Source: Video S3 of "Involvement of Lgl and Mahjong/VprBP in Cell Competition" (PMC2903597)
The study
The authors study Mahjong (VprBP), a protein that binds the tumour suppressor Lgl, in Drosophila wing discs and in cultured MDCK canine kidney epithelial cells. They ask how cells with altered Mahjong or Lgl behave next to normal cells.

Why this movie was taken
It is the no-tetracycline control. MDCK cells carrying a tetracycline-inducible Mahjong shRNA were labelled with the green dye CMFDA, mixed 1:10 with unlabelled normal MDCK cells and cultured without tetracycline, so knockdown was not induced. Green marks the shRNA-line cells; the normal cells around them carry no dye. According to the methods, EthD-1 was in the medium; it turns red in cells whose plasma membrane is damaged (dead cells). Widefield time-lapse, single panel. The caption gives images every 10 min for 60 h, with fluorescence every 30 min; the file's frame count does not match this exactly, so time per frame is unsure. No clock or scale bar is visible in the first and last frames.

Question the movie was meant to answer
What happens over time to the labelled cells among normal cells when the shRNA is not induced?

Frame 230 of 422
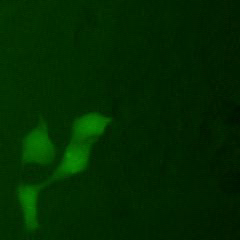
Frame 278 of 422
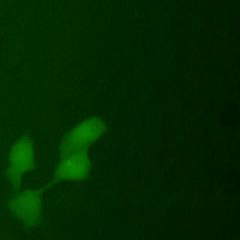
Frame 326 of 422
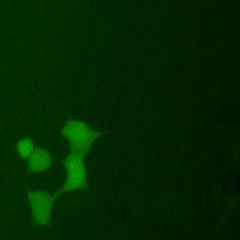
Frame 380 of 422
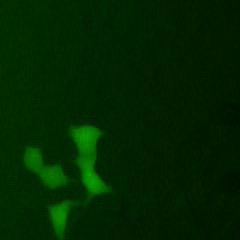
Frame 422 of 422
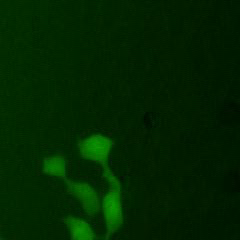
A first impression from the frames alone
A normal cell stays unusually small beside two shRNA-line cells for over 100 frames, then suddenly turns refractile, as if dying. Around frame 250 an unlabelled cell beside the middle labelled cell rounds and blebs strongly, and small compact cells lie there by frame 259. One of them can be followed at the same notch in frames 276, 293, 310, 319, 327, 336, 353, 370, 379 and 387. It does not spread like other daughters; it becomes a small, dark, round profile. By frame 396 it is a bright, rounded body, and it is still so at 413. The notes recorded the birth and the death as separate events; the stills suggest they may be one history. The affected cell is normal and its neighbours are shRNA-line cells, the reverse of the loser expected if the shRNA were active. Crowding-driven elimination of small cells is known in other epithelia, and a damaged or unequal division is also possible. One case cannot show competition.

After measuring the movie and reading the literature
A dwarf cell from an abnormal division dies
In a sheet of dog kidney cells, one undyed cell came out of an abnormal-looking division as a dwarf, stayed about a third to a half of the usual size for roughly twelve hours, then abruptly turned into a bright, dead-looking ball.

What cannot be tested comes first: this movie carries no readable death dye or nuclear marker, and the event happened once, in one cell of one movie. Death, three-way division and cause are inferences.

What is seen is solid. The first reader was right that one cell's birth and apparent death belong together. In the uninduced control, an undyed cell beside the dyed shRNA-line cells rounds up at frame 241. At 247-251 two refractile bodies of unequal size appear on its left and a dark, granule-rich body on its right; from 252 three compact bodies occupy its place. The smallest can be followed almost frame by frame to 391, and an automatic search linked the same track. Its area is 158 px at first and 182-245 px later, 0.30-0.53 of the field median. Between 391 and 393 it becomes a saturated bright sphere and stays so to the end. Matching frames to Figure 3B gives about 5 minutes per frame, so about 12 hours of life. It and its mother lie outside the dye in all 15 overlays.

Small size from birth favours a faulty division over competition: the two probable siblings enlarged by frame 347 in the same crowd, one of them also beside dyed cells. A three-way division fits best, but the third body overlaps a neighbour during 246-250, so two daughters plus a pinched-off fragment remains possible.

Some measurements pull the other way. The dwarf grew by about half until 347, then lost about a quarter by 371, just after a bright gap formed beside it. The lower sibling also shrank late, and the field was becoming denser. Crowding may therefore have delivered the final push, although the known MDCK pre-extrusion signal lasts minutes, not hours. Competition by uninduced shRNA-line cells has almost no support, but with one event no rate can be compared.

It does not recur in either tetracycline movie, where lasting bright bodies are dyed cells apart from one edge body; only one uninduced movie exists.

The passages found in the paper follow only dyed cells. Figure 3B happens to include the rounding mother and the living dwarf, without comment; Figures S3-S5 and S8 were not opened. Unequal multi-daughter division, chromosome imbalance and some deaths are already known in transformed cells. What remains new is one traced example in an epithelial sheet. It is not evidence about cell competition.

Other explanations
1. Crowding-driven loss of a small cell (about 30%; could also be the last step of the best explanation). For: T shrank from 245 to 182 px between 347 and 371, the median segment falls from 526 to 405, and a bright gap is fixed beside T for about 50 frames (about 4 h) before the change. Against: the known MDCK pre-extrusion junction brightening lasts about 6.5 min, and T was already small at birth.
2. Competition exerted by shRNA-line cells (about 3%). For: T touches dyed cells in the overlays. Against: knockdown is not induced, T was small at birth, and the lower sibling, which also adjoins them, survived. 1 event; no rate can be compared.
3. Two daughters plus a pinched-off nucleus-poor fragment (about 15%, counted inside the best explanation). For: tiny, vesicle-like birth, no clear nucleolus. Against: a bordered cell profile kept for about 12 h with early enlargement.
4. The bright body is other debris landing on T (about 5%). Against: it appears at T's exact place with similar diameter as the dark profile vanishes.
5. Tracking error or splice (about 2%). Against: near-consecutive frames and an independent track.

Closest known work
Nearest, opened by keyword: PMC3382600. HeLa cells under confinement make 3-5 daughters, unevenly sized, with some deaths and mostly viable daughters. Same: unequal multi-daughter division. Left as new here: one dwarf product followed for about 12 h inside an epithelial sheet to an abrupt death-like change, n = 1.
PMC2289843 (opened by keyword): multipolar mitoses in transformed cells, including HEK293, give unequal, often nullisomic daughters, and it cites poor clonal survival. Same: the likely genetic cause. Differs: no dwarf stage or monolayer.
PMC12571905 (opened by keyword): crowded MDCK cells extrude after brief shrinkage with a bright junction of about 6.5 min. Same: cell type and bright gap. Differs: T was small from birth and its gap lasted hours.
PMC4848481 (abstract only): scribble-knockdown MDCK cells are compacted and killed by normal cells. Differs: here the lost cell is a normal one.
PMC5905977 (abstract only): in C. elegans the smaller daughter of certain unequal divisions dies. Differs: programmed lineage.
PMC5355243 (abstract only): multipolar divisions of binucleated human epithelial cells.

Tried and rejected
Whole-field linking of bright pixels at a low threshold was swamped by cell borders. A stricter detector found T as the only compact bright body with at least 20 detections in the main movie and recovered the visible dyed deaths in S1 and S2; shorter or irregular deaths, and deaths at the edges, could be missed. The fraction of segments smaller than T (7-14%, apart from failed frame 267) goes against calling T the smallest, but over-segmented fragments make it unreliable. An EthD-1 readout was not possible. Joining two different cells was rejected. T starting large and being squeezed small was rejected, though a late loss of about a quarter is real in the measurement. Not done: measuring many newborn pairs away from dyed cells; only one newborn neighbour and two siblings were measured.

